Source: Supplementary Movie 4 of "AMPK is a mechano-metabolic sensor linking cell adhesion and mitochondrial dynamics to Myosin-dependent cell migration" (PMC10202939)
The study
The authors compare human cancer cell lines that migrate in different ways on or in soft collagen I matrices, and test how adhesion, energy metabolism, mitochondria and the actomyosin cytoskeleton relate to the way a cell moves.

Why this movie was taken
It is part of the comparison of mitochondrial organisation between cell lines. It shows one living, untreated A375P human melanoma cell; a companion movie shows A375M2, a line derived from A375P by repeated lung colonisation in mice. Red is MitoTracker Deep Red (mitochondria), blue is Hoechst (nucleus), green is LifeAct-GFP (F-actin). It is a single-panel 3D reconstruction. The first half shows only red and blue; in the second half the green channel is added, so the appearance of green is a display change, not an event in the cell. The paper's text says cells for this comparison were grown on collagen I. A clock is printed (00:00 on the first frame, 00:27 on the last), but its units are not stated and it may restart between halves. No scale bar is visible.

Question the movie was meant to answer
What do the mitochondria of this cell look like, how are they arranged, and do they change over time?

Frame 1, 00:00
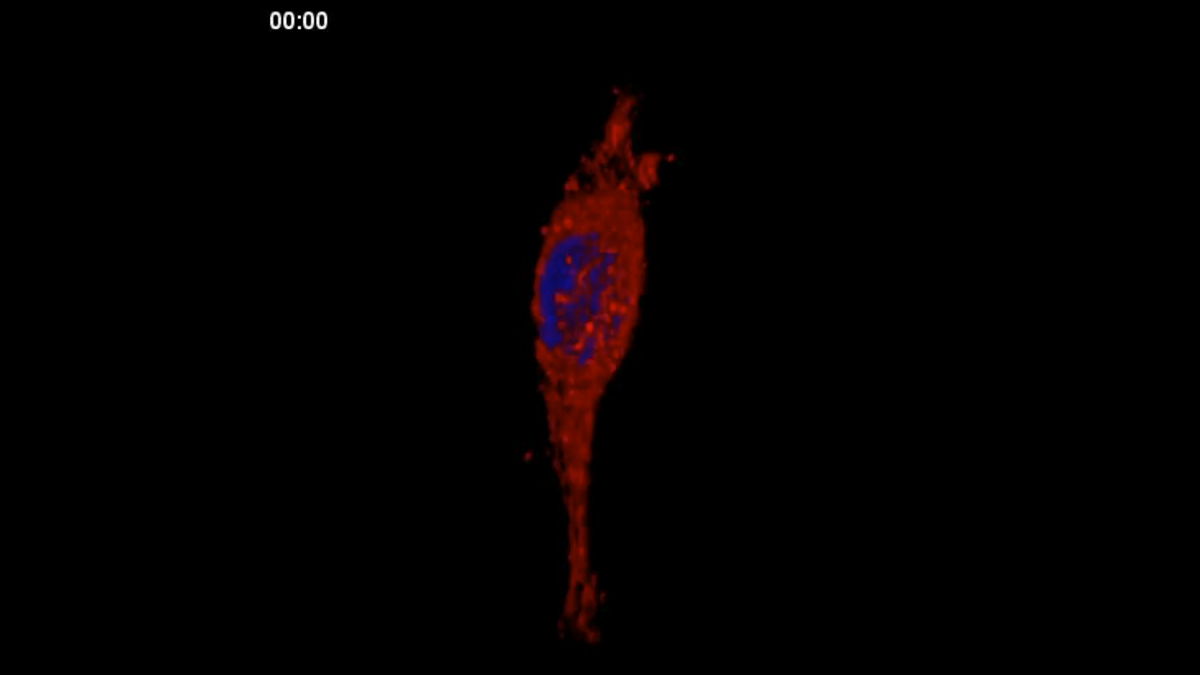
This melanoma cell is stretched along a single axis, the shape expected when actin-driven protrusion and adhesion to collagen outweigh cortical contraction. In other work, A375P is more elongated and less contractile than A375M2, whose high Rho-ROCK-driven myosin activity favours rounded, amoeboid movement (PMC7575593). Mitochondria supply ATP for actin turnover and myosin contraction; they travel on microtubules and continually fuse and divide, so their shape and position may reflect local energy demand. The movie asks how they are arranged in this cell and whether that changes.

Here a swollen body holds the nucleus, which lies toward one side, and tapers into a long, thin process. At the opposite end, the branched end, the mitochondrial signal breaks into shorter, ragged branches; the cell edge is unlabelled, so these could be separate extensions or mitochondria inside one process. MitoTracker, which needs membrane potential to load, labels the cell from the perinuclear region far out toward both ends, so polarised mitochondria probably reach into the processes. Over the nucleus they resolve as bright grains and short curved threads, and in the long process as streaks along its axis, probably following microtubules. Elsewhere the signal is too continuous to separate a fused network from crowded mitochondria, diffuse dye or rendering blur. One frame cannot show which end leads, or whether the cell is migrating at all.

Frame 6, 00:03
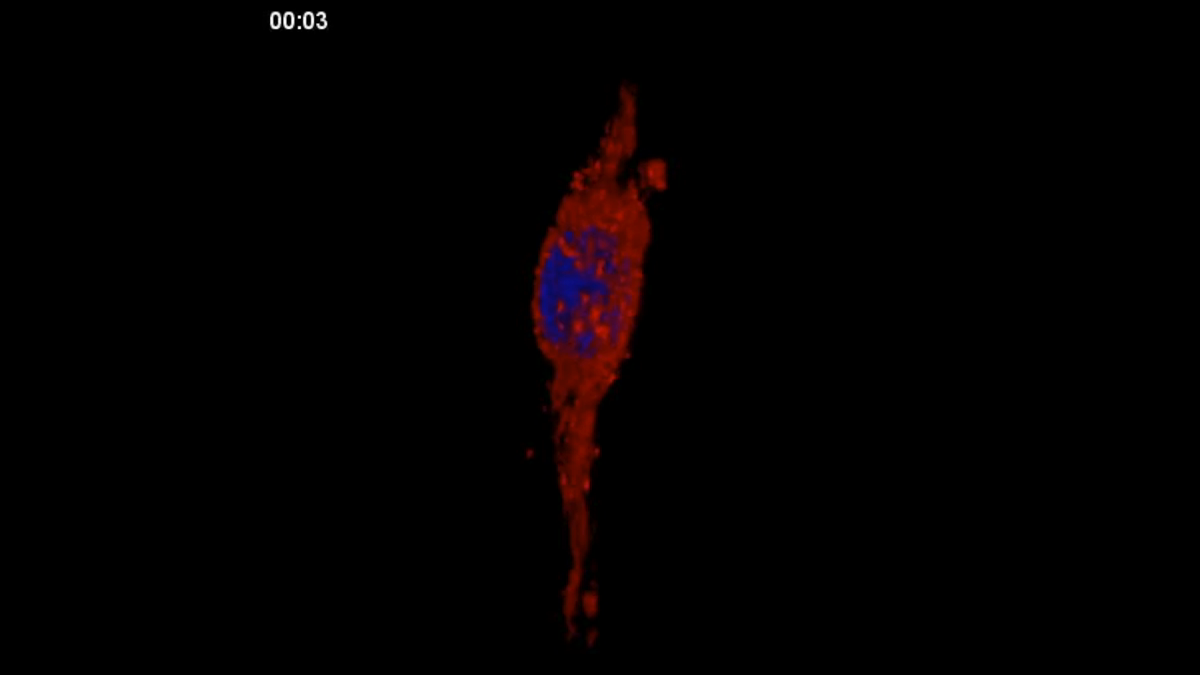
The cell is reorganising mitochondria locally while keeping its elongated shape and its place. The nucleus and both tips stay almost where they were, so there is no net migration yet, and the cell's two ends are probably still anchored to collagen.

Over the nucleus, the mitochondrial pattern has changed: a short curved thread now lies across the edge nearer the branched end, grains cluster toward the long process, and more of the nuclear centre is uncovered. Microtubule transport, fusion and fission could all do this, but I cannot match individual mitochondria between the frames, and a small shift in depth or in the rendering could contribute.

At the branched end, labelled material has gathered into one more continuous, tapering process, beside a compact side lobe. The far part of the long process is thinner and broken near its tip. MitoTracker does not mark the cell membrane, so this may reflect fewer or dimmer mitochondria there rather than retraction.

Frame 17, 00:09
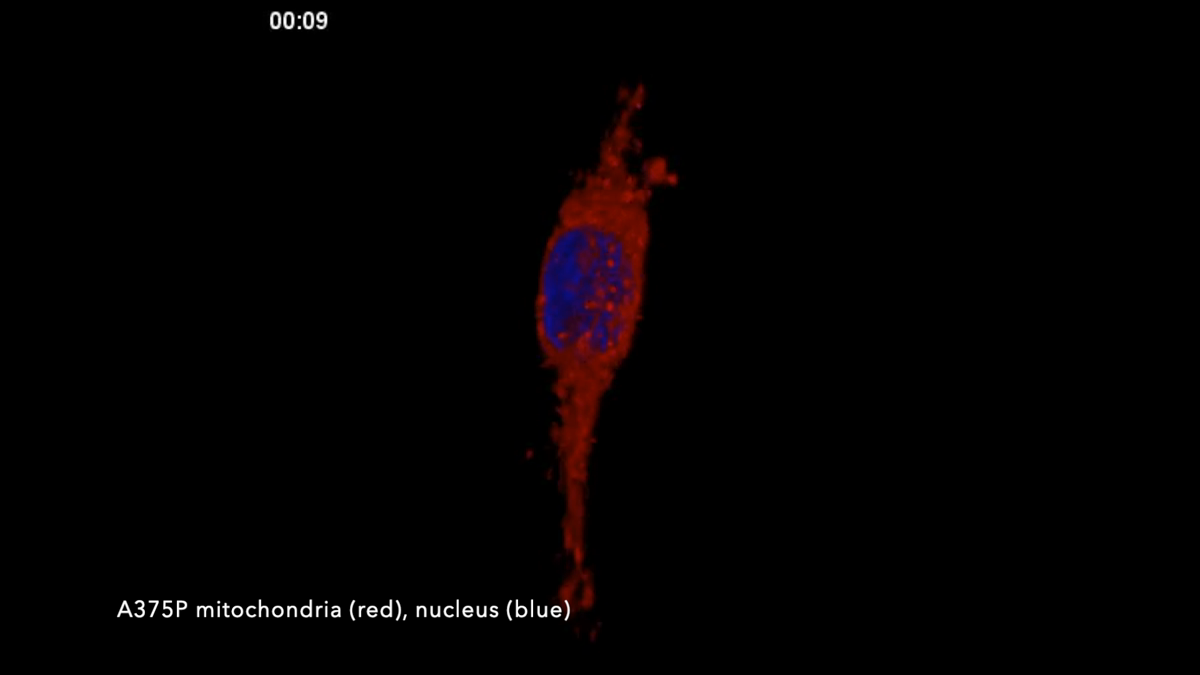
Mitochondrial label is clearing from over an almost stationary nucleus, with no net migration. The picture is unchanged at 00:06 and then switches at 00:09, so it was held and the speed of change cannot be read.

The curved thread and coarse grains over the nucleus have given way to finer puncta, mostly on the side with more cytoplasm. The visible nuclear area has grown by about a quarter and the signal over its middle has dropped by about a quarter, yet the cytoplasm beside the nucleus is as bright as before. Kinesin- and dynein-driven transport could clear mitochondria from above the nucleus, and fission could make them smaller, but losing the uppermost layer from the rendered volume would do the same.

At the branched end, the continuous process is broken and forked again, so the consolidation I described at 00:03 did not last. The long process is ragged near the nucleus, and its far end now carries a small loop of mitochondrial signal, perhaps from mitochondria moving or the tip remodelling. Labelling still extends far toward both ends, so the overall arrangement persists while local detail changes.

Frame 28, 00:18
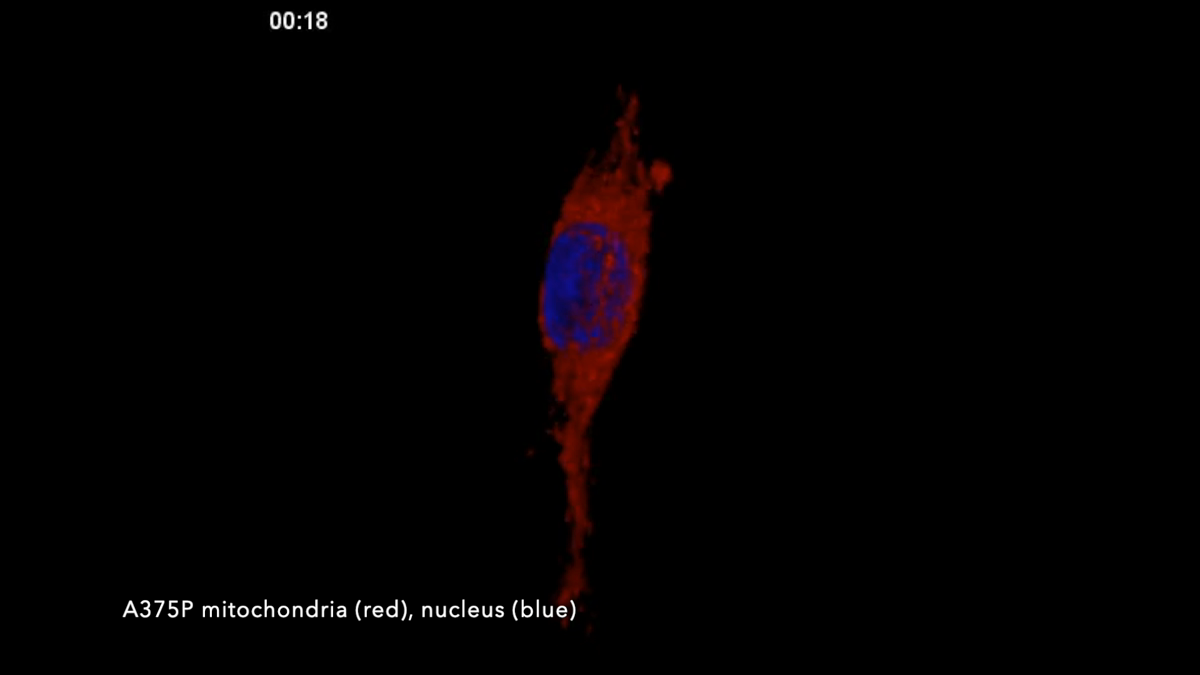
The mitochondrial pattern keeps changing in detail while nucleus, cell axis and both ends stay in place, so the cell still looks anchored rather than migrating. Most of the puncta over the nucleus are gone by 00:12, leaving a few grains. The picture is then unchanged through 00:15, another held frame, and by 00:18 short, partly aligned threads run along the side with more cytoplasm. Fusion or lining up along microtubules could turn grains into threads, but so could viewing a slightly deeper layer, so this sequence cannot settle whether the fission I suggested at 00:09 took place.

The nucleus is still being uncovered, and the labelled area of the cell has shrunk by about a tenth since 00:09. A labelled speck lying off the cell beside the long process has dimmed to about half over the same steps. Cell physiology should not dim such a speck, so bleaching or a change in depth probably contributes to the loss inside the cell as well.

The label spreads a little where the body meets the long process at 00:12 but is back to its earlier width by 00:18. Farther out, the signal dims and breaks, then forms a thin strand again, without the terminal loop. At the branched end, finer strands fan from the body, and the side lobe persists but is rounder. Detail turns over, yet the body-to-processes distribution holds.

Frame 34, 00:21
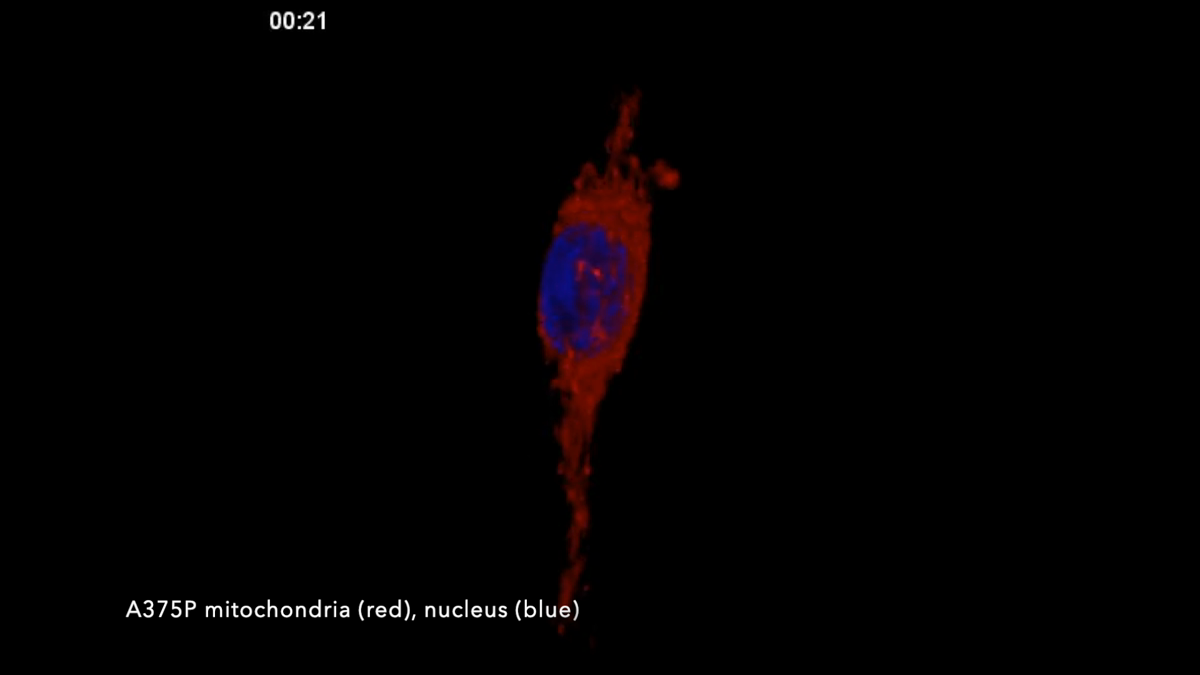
The pattern of mitochondria over the nucleus is replaced in a single step, without migration: nucleus and both ends hold position. The partly aligned threads on the cytoplasm-rich side are gone, leaving a short, bright, bent thread near the nuclear centre and a small patch toward the long process. Threads and grains have now alternated over the nucleus, so there is no steady trend toward fusion or fission. There is a steady trend in coverage, because the nucleus has become more exposed in every image since the start. The labelled speck off the cell has now disappeared, so depth or bleaching probably explains some of that exposure, and turnover of mitochondria need not explain all of it.

At the branched end, the fanned strands have given way to one thin process with short, arched stubs at its base, where mitochondria may be bending back along curved microtubules or the cell edge may be remodelling. The side lobe sits slightly farther out and appears to have a thin link to the body. It has stayed in almost the same place in every image, so it is a lasting structure that holds mitochondrial signal, but MitoTracker alone cannot show whether it is one protrusion or a group of blebs.

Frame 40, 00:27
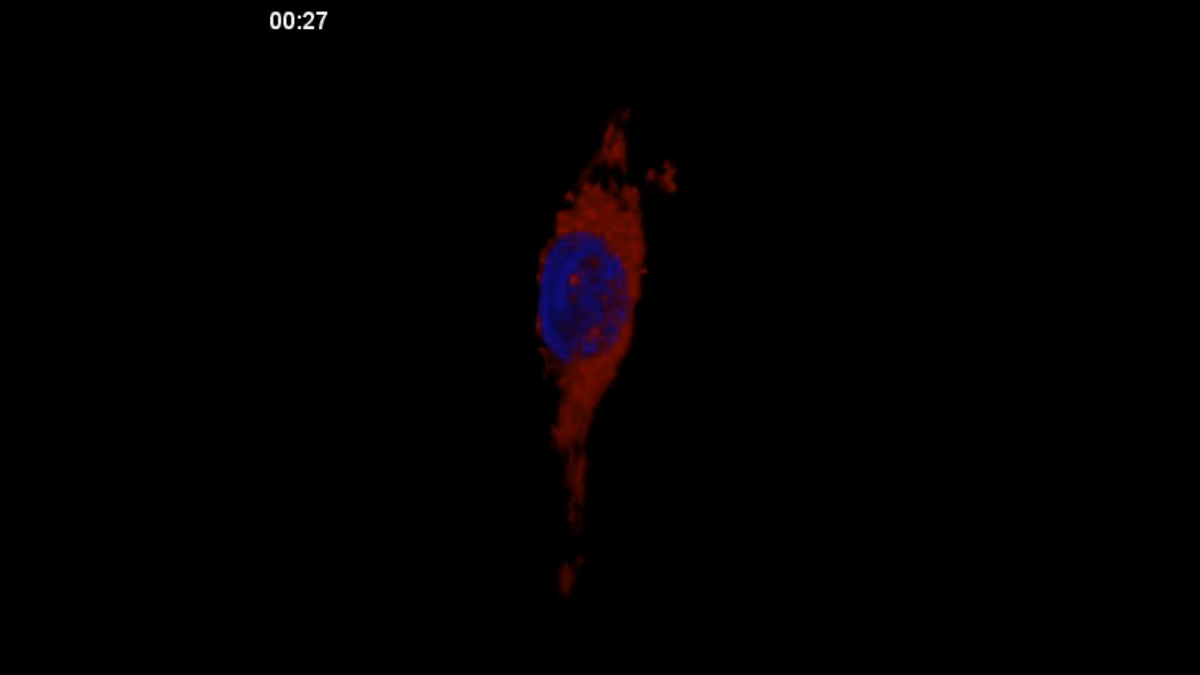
Detectable mitochondrial labelling is thinning, most obviously at both ends of the cell, while the nucleus and the elongated body stay essentially in place, so there is still no clear migration. This is the end of a continuous decline: the labelled area has fallen in every image and is now a little over half of what it was at 00:00, with about a quarter of the area lost since 00:21. In the long process, the strand is narrower by 00:24 and by 00:27 has a gap, with an isolated patch beyond it. That patch suggests the process still extends past the gap and has not simply retracted. The tip at the branched end also reaches less far, and the side lobe has become a broken cluster without a visible link to the body, though unlabelled cytoplasm could still connect it.

Mitochondria may have moved toward the body or lost membrane potential. However, the body has dimmed slightly rather than brightened, as it should if mitochondria had gathered there, and the speck off the cell had already faded out. Bleaching or a depth change that pushes thin regions below detection is therefore the likelier main cause. Over the nucleus, the bent thread gives way to scattered grains, then mainly one bright grain. Labelling remains densest around the nucleus, with sparse outposts in the processes.

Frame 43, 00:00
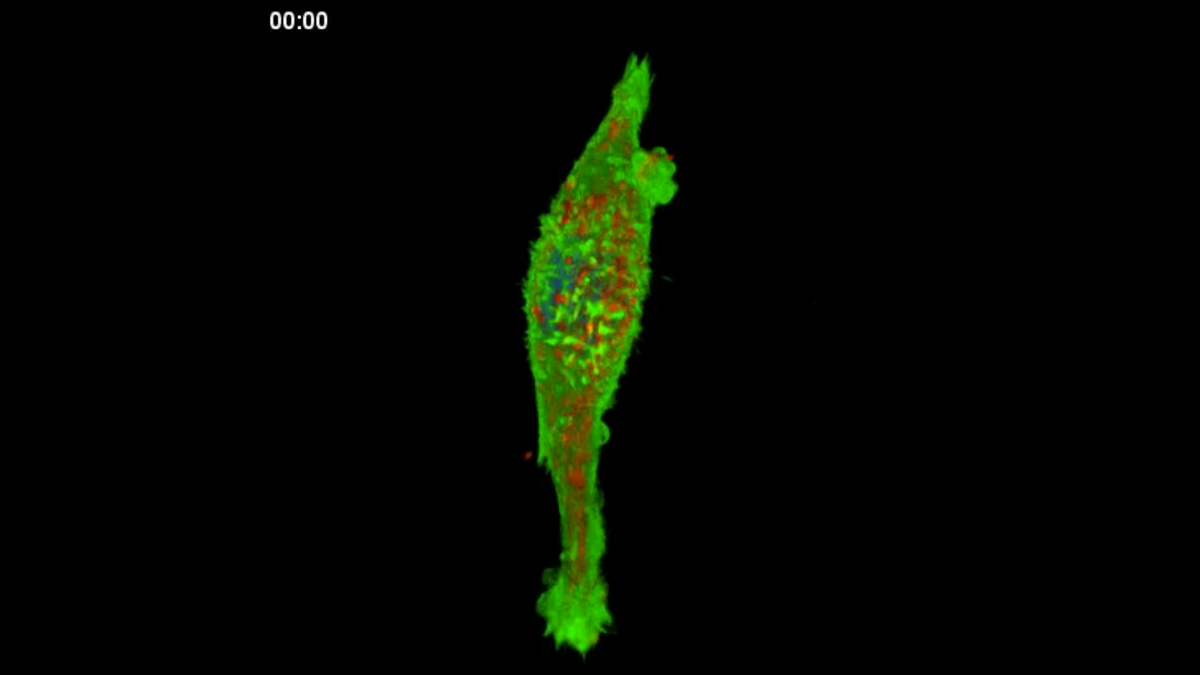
The clock has restarted and LifeAct has been added. The mitochondrial pattern over the nucleus and along the long process matches the first image of the movie, so the apparent return of mitochondria is a replay from the start, not recovery. F-actin now shows the cell's true extent. The branched end is one continuous, tapering process with a spiky tip, so the mitochondrial branches lie inside it. The long process ends in a broad, spiky, actin-rich foot. Both ends are probably adhesive.

Visible mitochondria fill the body and line up along the long process, then seem to stop before the foot. The red-and-blue view of the same moment shows streaks running well into the foot, so dense overlying actin hides them there. Only the last few percent of the cell's length at the branched-end tip lacked signal in that view. Mitochondria could therefore supply ATP within the foot as well as from behind the tip.

The side lobe is a cluster of rounded, bleb-like bulges joined to the body and holding mitochondrial signal. Smaller bulges sit along the long process and foot, so this elongated cell also carries bleb-like structures, probably pressure-driven. Short actin ridges, probably microvilli or folds, cover the surface over the nucleus.

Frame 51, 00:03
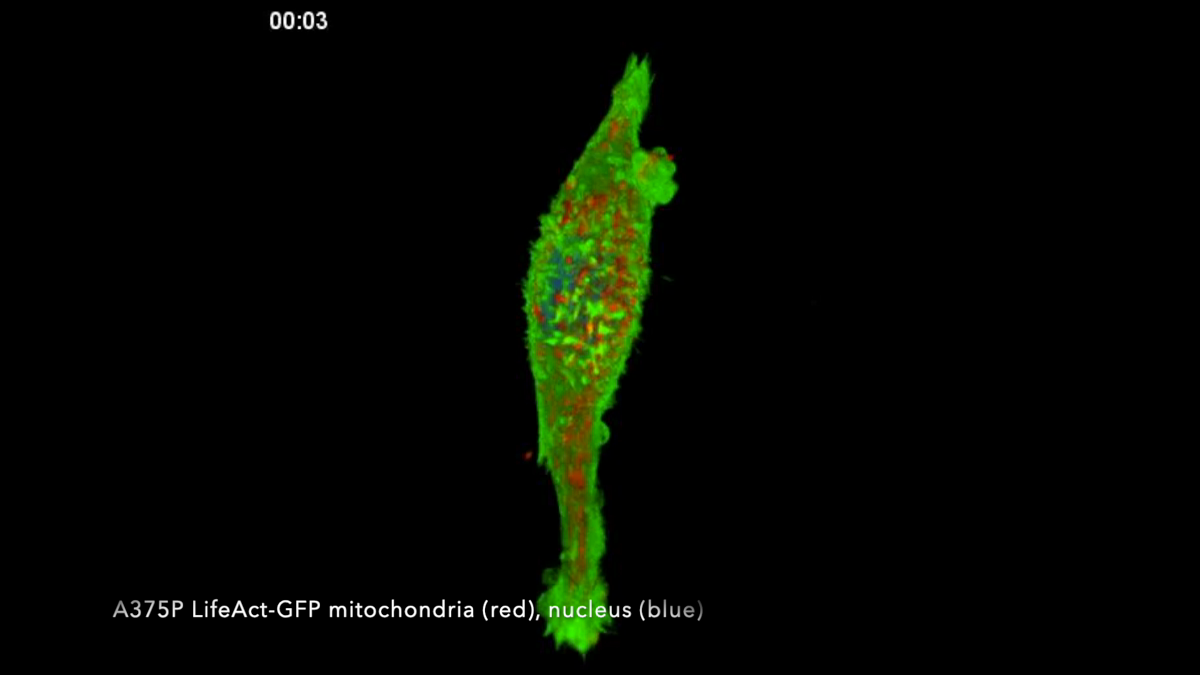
The cell shows no change over this step, and that should not be read as stillness. F-actin spikes at both tips, the rounded bulges of the side cluster and long process, the ridges over the nucleus and every visible mitochondrial grain are the same as before, so the same image has been held while the clock advanced. In other cells, blebs typically retract over about one to two minutes (PMC4632591) and filopodium-like spikes also remodel quickly, but with unknown clock units this interval cannot tell us whether these ones are stable.

In the first half, the mitochondrial pattern over the nucleus had already changed by 00:03. The clock and the images are therefore not matched in the same way in both halves, and mitochondrial and actin changes should be paired by matching the mitochondrial pattern, not by clock reading.

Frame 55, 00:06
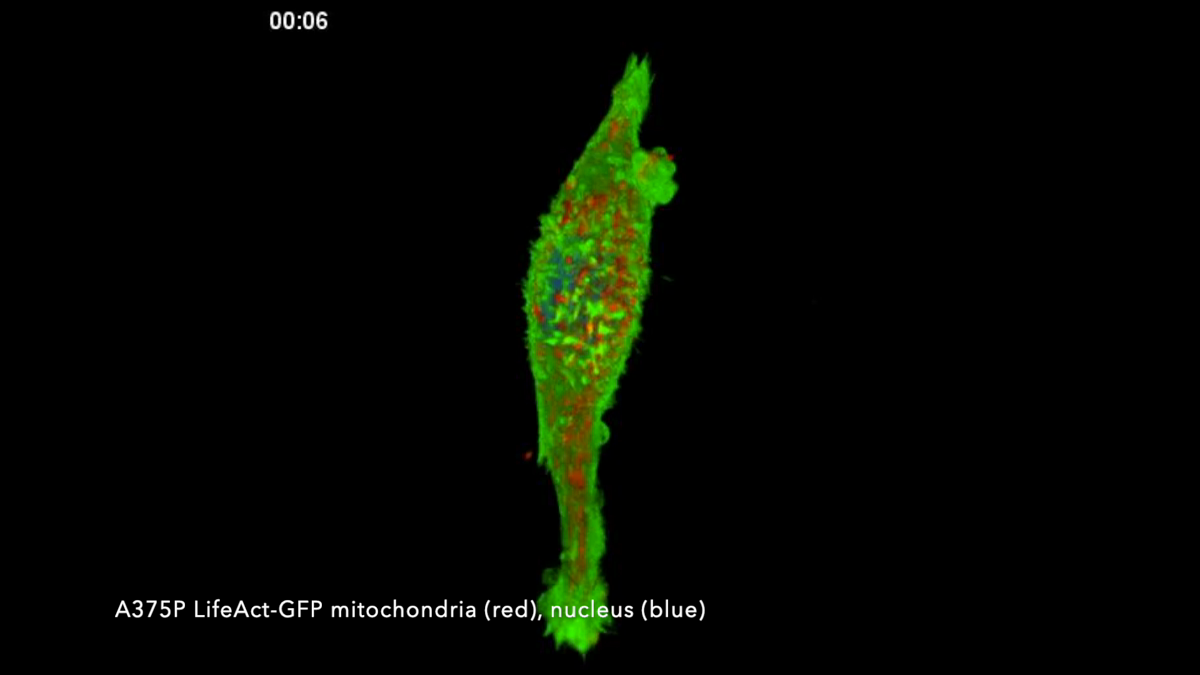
The cell again shows no change: the actin spikes at both ends, the bleb-like bulges, the ridges over the nucleus and the mitochondrial grains all match 00:03, so this is still the same held image. It therefore adds no evidence that the blebs are stable or that mitochondria have stopped moving.

The still arrangement does show how the long process is organised. Mitochondria form a central file of streaks, with one larger clump, between actin-rich margins. The file seems to fade near the foot, but there it passes under dense actin rather than ending. Such a layout would fit microtubules running along the core and cortical actin at the edges, though microtubules are not labelled. One margin ends in a straight, spiky spur pointing toward the foot, probably a part of the edge held by adhesion to collagen. The MitoTracker-positive speck beside it has no visible actin link to the cell, so it may be debris or a shed fragment.

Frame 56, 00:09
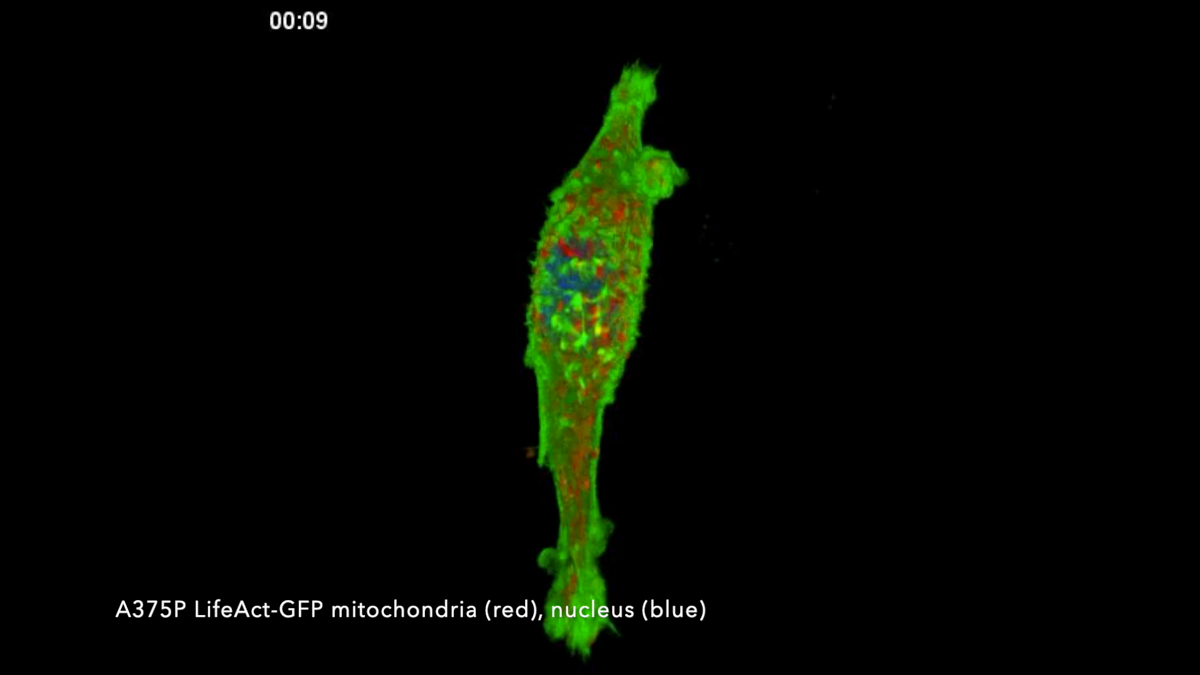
The cell is remodelling its actin cortex at several sites at once while staying in place, so the surface is active even though the cell is not migrating. The rounded bulge on the long process near the body has gone, and others now stand out on both sides of the neck above the foot. This fits bleb turnover: pressure lifts the membrane off the cortex, then actin and myosin rebuild beneath it and pull it back. The side cluster persists but has lost its separate lobes and gained an outward point. The opposite tip is blunter and reaches slightly less far, whereas the straight spur barely moves, supporting adhesion there.

A bent mitochondrial thread now lies at the nuclear edge nearer the branched end. It is the one seen at 00:03 in the first half, and the streaks in the long process match too, so this is the second image of the same recording under a different clock reading. A mitochondrial streak is now visible in the foot. Mitochondria were already there in the first image beneath the actin, so thinner actin may simply have exposed them. Surface ridges over the nucleus have rearranged too, which may also change which mitochondria are visible.

